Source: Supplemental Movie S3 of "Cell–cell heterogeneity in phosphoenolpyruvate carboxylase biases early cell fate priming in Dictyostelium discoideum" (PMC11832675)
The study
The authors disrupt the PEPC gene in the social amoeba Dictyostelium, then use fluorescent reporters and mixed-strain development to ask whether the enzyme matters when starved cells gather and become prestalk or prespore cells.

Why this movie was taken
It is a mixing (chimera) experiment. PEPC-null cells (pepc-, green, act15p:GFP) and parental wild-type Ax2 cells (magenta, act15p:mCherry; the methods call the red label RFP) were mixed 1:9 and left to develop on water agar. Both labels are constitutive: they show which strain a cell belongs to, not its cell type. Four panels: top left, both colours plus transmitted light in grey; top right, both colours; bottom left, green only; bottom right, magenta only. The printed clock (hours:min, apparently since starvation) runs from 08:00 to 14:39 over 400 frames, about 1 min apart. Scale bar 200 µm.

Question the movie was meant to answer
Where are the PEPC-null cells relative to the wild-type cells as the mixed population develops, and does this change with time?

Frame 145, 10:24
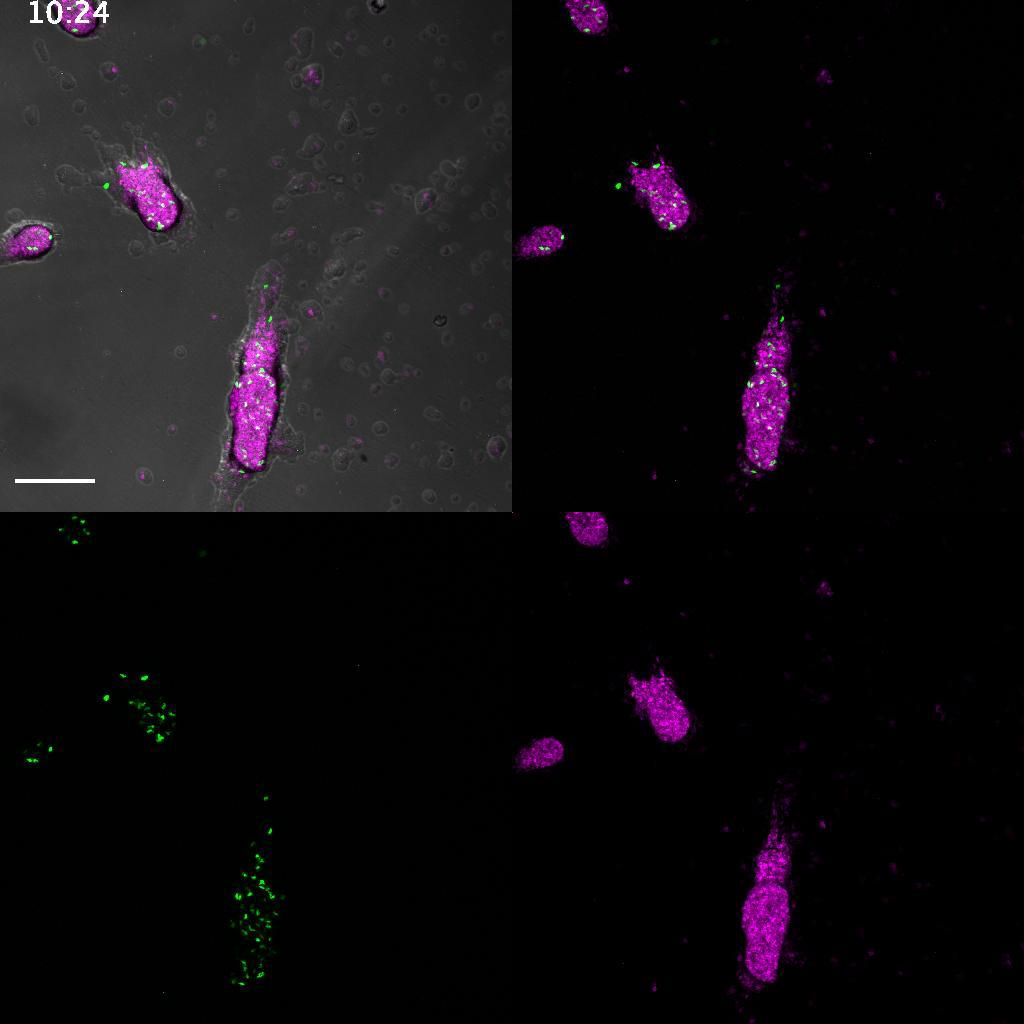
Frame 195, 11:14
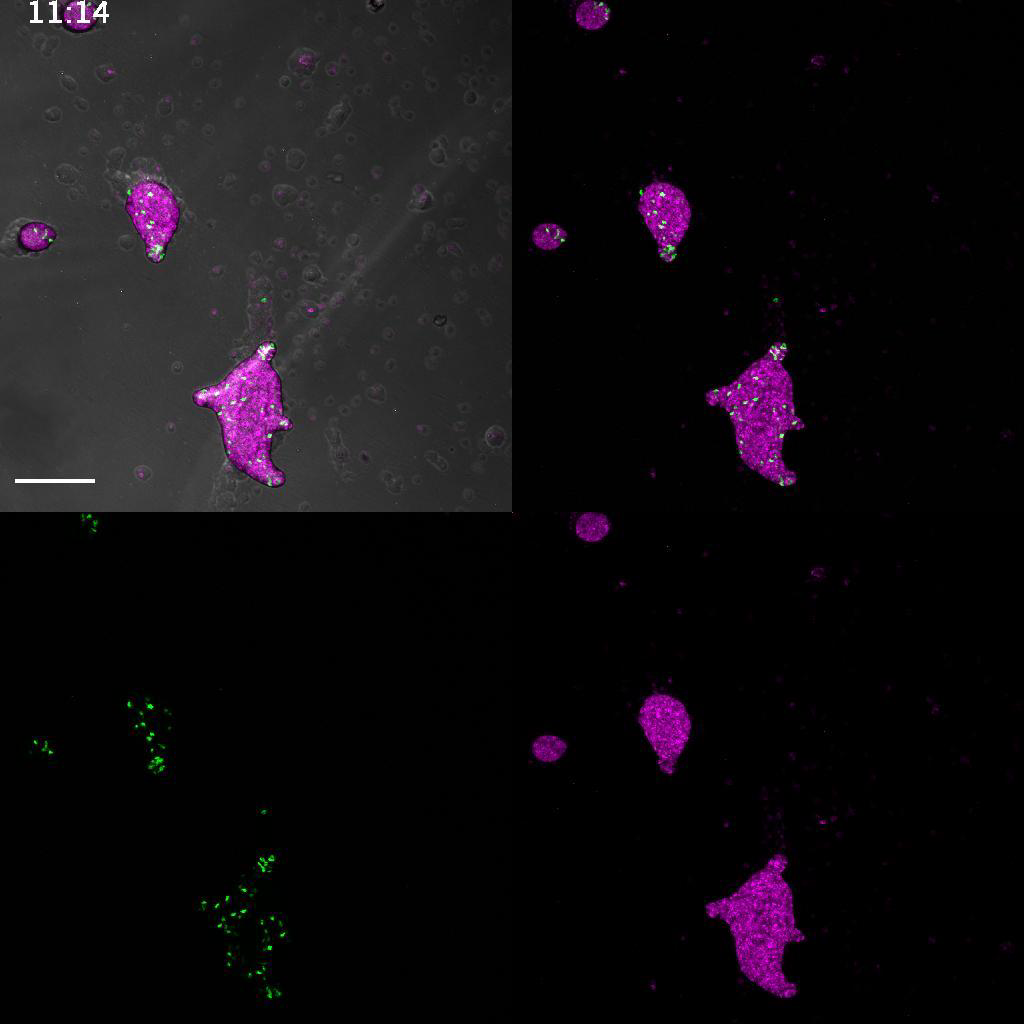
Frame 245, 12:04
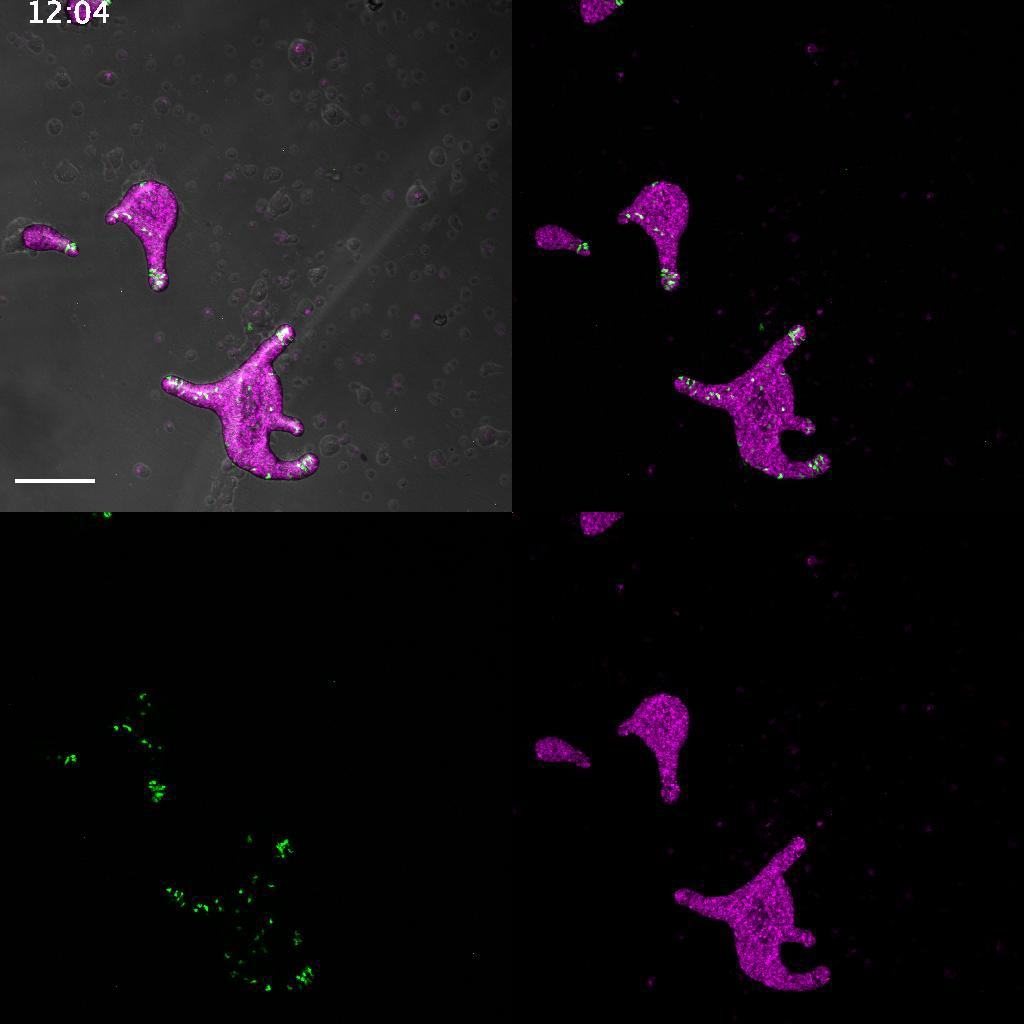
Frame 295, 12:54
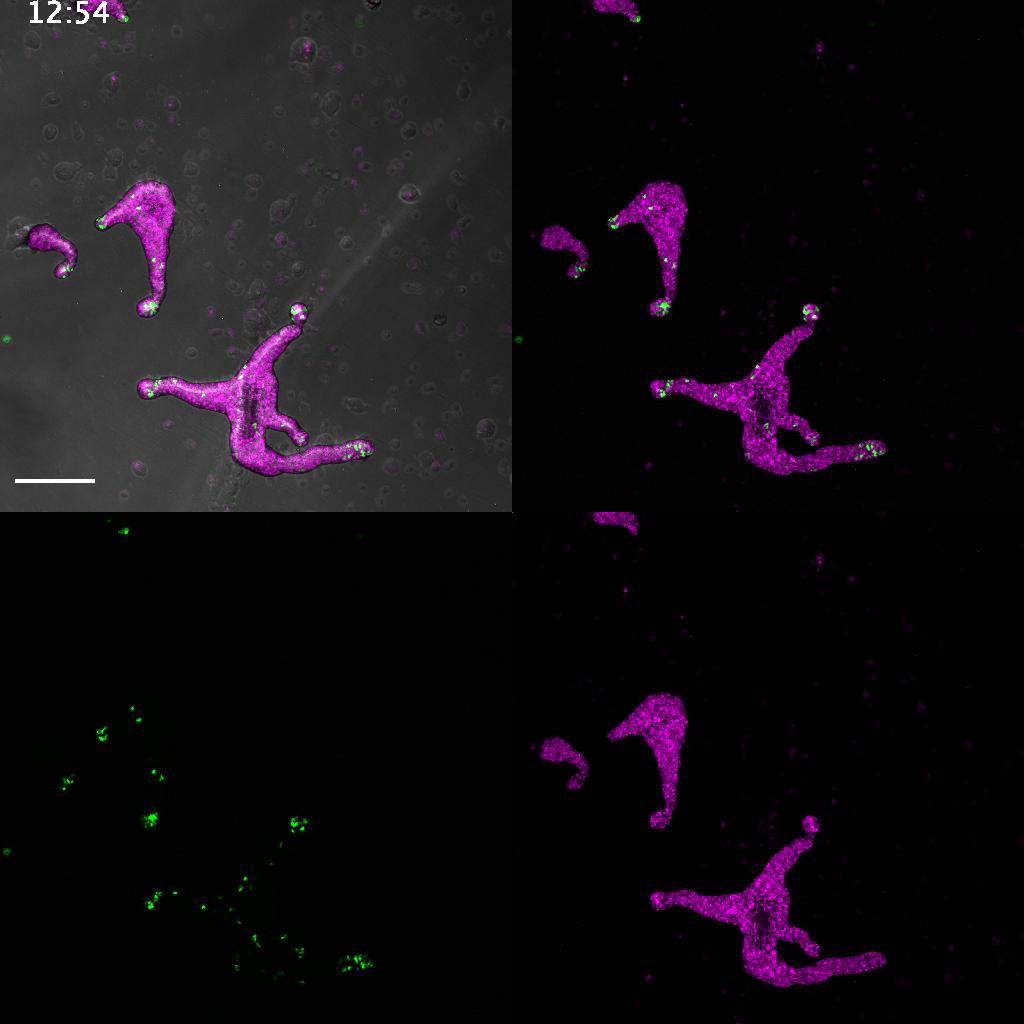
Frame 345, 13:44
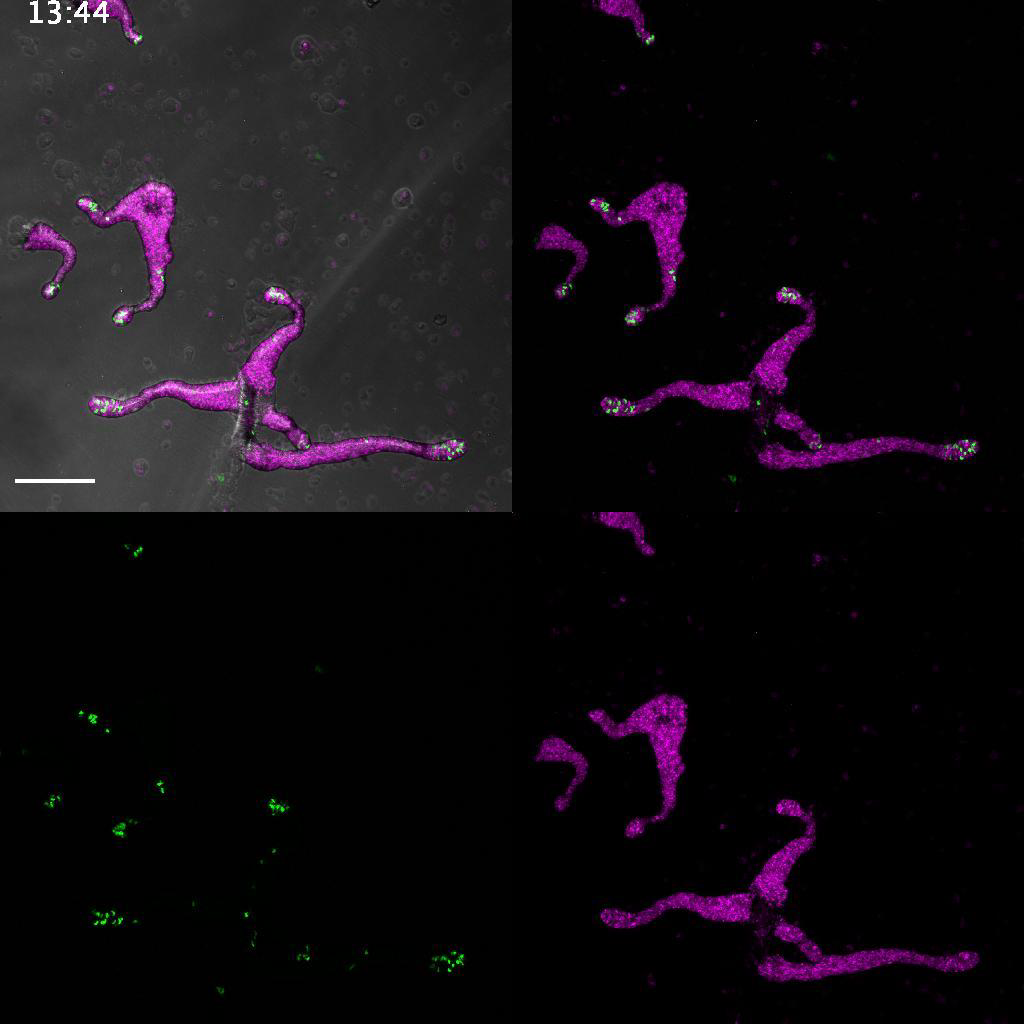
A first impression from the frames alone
Pepc- cells leave an intermixed state, concentrate at most tips and are nearly excluded from slug rears. Seen: GFP-marked mutants are spread through the masses at 10:24. They concentrate at most tips from 12:54, while the long rear of the lower slug is almost all Ax2. The notes measured 86% of the GFP signal within 80 µm of a tip (27% of cell area) at 13:44. Known: prestalk cells occupy slug fronts and prespore cells the rear. Inference: losing PEPC biases cells toward prestalk behaviour or away from prespore behaviour in competition with Ax2, perhaps by making them act like metabolically poorer cells. The label shows strain only, so faster movement, different adhesion or a label effect are alternatives.

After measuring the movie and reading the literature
Cells lacking PEPC gather at slug tips
In a mix with normal cells, slime mould cells lacking the metabolic enzyme PEPC start out scattered, then collect at all eight growing tips in this one movie; the paper itself already reports this.

The observation is real, and it is the source paper's own result. What this movie cannot test is why: it has no fate marker, label swap, rescue or control movie, and it is one field of 4 bodies, 8 tips and roughly 40 visible mutant cells.

At 10:24 the mutants are interspersed: their neighbour counts match random placement. As tips push out, mutants move in. With automatically defined protrusions, green share against magenta share is 12% v 5% at 10:56, 13% v 6% at 11:02 (just inside the null), 28% v 9% at 11:14 and 67% v 26% at 12:02. At 13:44, 92% of green lies within 80 µm of a tip against 24% of magenta; no random placement exceeded 50%. Tested separately, 8 of 8 tips exceed overall cover at four times, and 4 of 4 bodies are enriched, all individually significant at 13:44. The evidence is uneven: the top mound has about two visible mutants and is not significant alone earlier, the short arm is weak, and a wide 80 µm circle hides enrichment at some tips. In the one slug profiled, mutants cover nearly half of the first 50 µm, under 1% between 100 and 200 µm, and 1-4% further back. In-body green is roughly steady to 12:54, so movement explains more than selective loss.

The front of a slug is the prestalk zone, so fate bias is the natural reading, but it is inferred. The paper supplies support: an Ax2/Ax2 mix with the same labels shows no bias, and mature mutants lie in stalk and upper cup; pure mutant slugs have more prestalk and fewer prespore cells, and PEPC restores the prespore number. Movies S1 and S2 contain no mixtures. Motility or adhesion remains a lesser possibility.

The added idea that mutants act like metabolically poorer cells is not supported as stated. They have higher ATP, though lower mitochondrial staining; ATP-rich cells go to the front, and glucose-starved cells avoid the extreme tip, where mutants are densest in the slug profiled.

The paper states the finding and marks four of these tips at 12:30. It does not plot the kinetics, and 'scattered' until 11 h is slightly late by my measurement. That is a detail from one field. Interest is low.

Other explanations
Motility, adhesion or chemotaxis difference without prestalk fate: about 10%. For: the movie records position only, and pure pepc- develops late. Against: later stalk and upper-cup positions and changed marker ratios in pure pepc-. Not excluded.
GFP label effect: about 3%. Against: the same-label Ax2/Ax2 control is not biased. Weakness: stills, no numbers, no label swap.
Focus, thickness or display: under 2%. Magenta in the same place is the denominator, and thresholds agree in direction.
Selective loss of mutants from rears: a minor contribution. In-body green holds at about 95,000-107,000 from 10:24 to 12:54 while the tip share rises. It falls later (71,736 at 14:39), when tips reach the frame edge and more green lies outside bodies, so some late loss is possible.
Chance: excluded for pooled data and the two large bodies; not for the top mound alone before 13:44.

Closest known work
PMC11832675 (opened): the source, and nearest; same movie, finding and interpretation. Left as new: only numbers for onset and depth in one field.
PMC3838634 (opened in passages), Chattwood 2013: 10:90 mixes where glucose-starved wild-type cells take prestalk positions; same design, but nutritional, and pstO/pstB instead of the extreme tip.
PMC7318147 (opened in passages), Hiraoka 2020: ATP-rich cells mixed in the mound move to the front around tip formation; natural variation, not a mutant.
PMC5541345 (opened in passages): AMPKα-null cells in Ax2 chimeras avoid spores but lie in the rear-guard and among anterior-like cells.
PMC8606421 (opened in passages): review noting that mutants defective in vesicle acidification localize anteriorly in mixtures.
PMC10985001 (opened in passages): refed cells take prestalk-like positions, attributed to adhesion; relevant to the adhesion rival.
PMC6598861 (opened in passages): the atg7-null spore defect is cell-autonomous in a mix; less close.

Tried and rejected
Green-neighbour clustering as a late sorting test fails, because cells merge into single objects and counts fall below the null at 11:50-12:40; replaced by area shares.
Short arm as an exception: 0.03 within 80 µm, but that circle includes the neighbouring slug; 0.15-0.17 within about 32 µm v 0.06-0.08 overall. It stays one of the weakest tips.
Left-behind mutants at the old junction: 6.0% of green v 1.3% of magenta at 14:39, but this is about three cells.
Earlier edge sorting: median depth of green matches the body to 10:40.
Hand-marked tips could be biased by seeing the green, so the automatic protrusion test was added; it agrees, with smaller odds ratios (2.4-6.5 at 10:50-12:20).

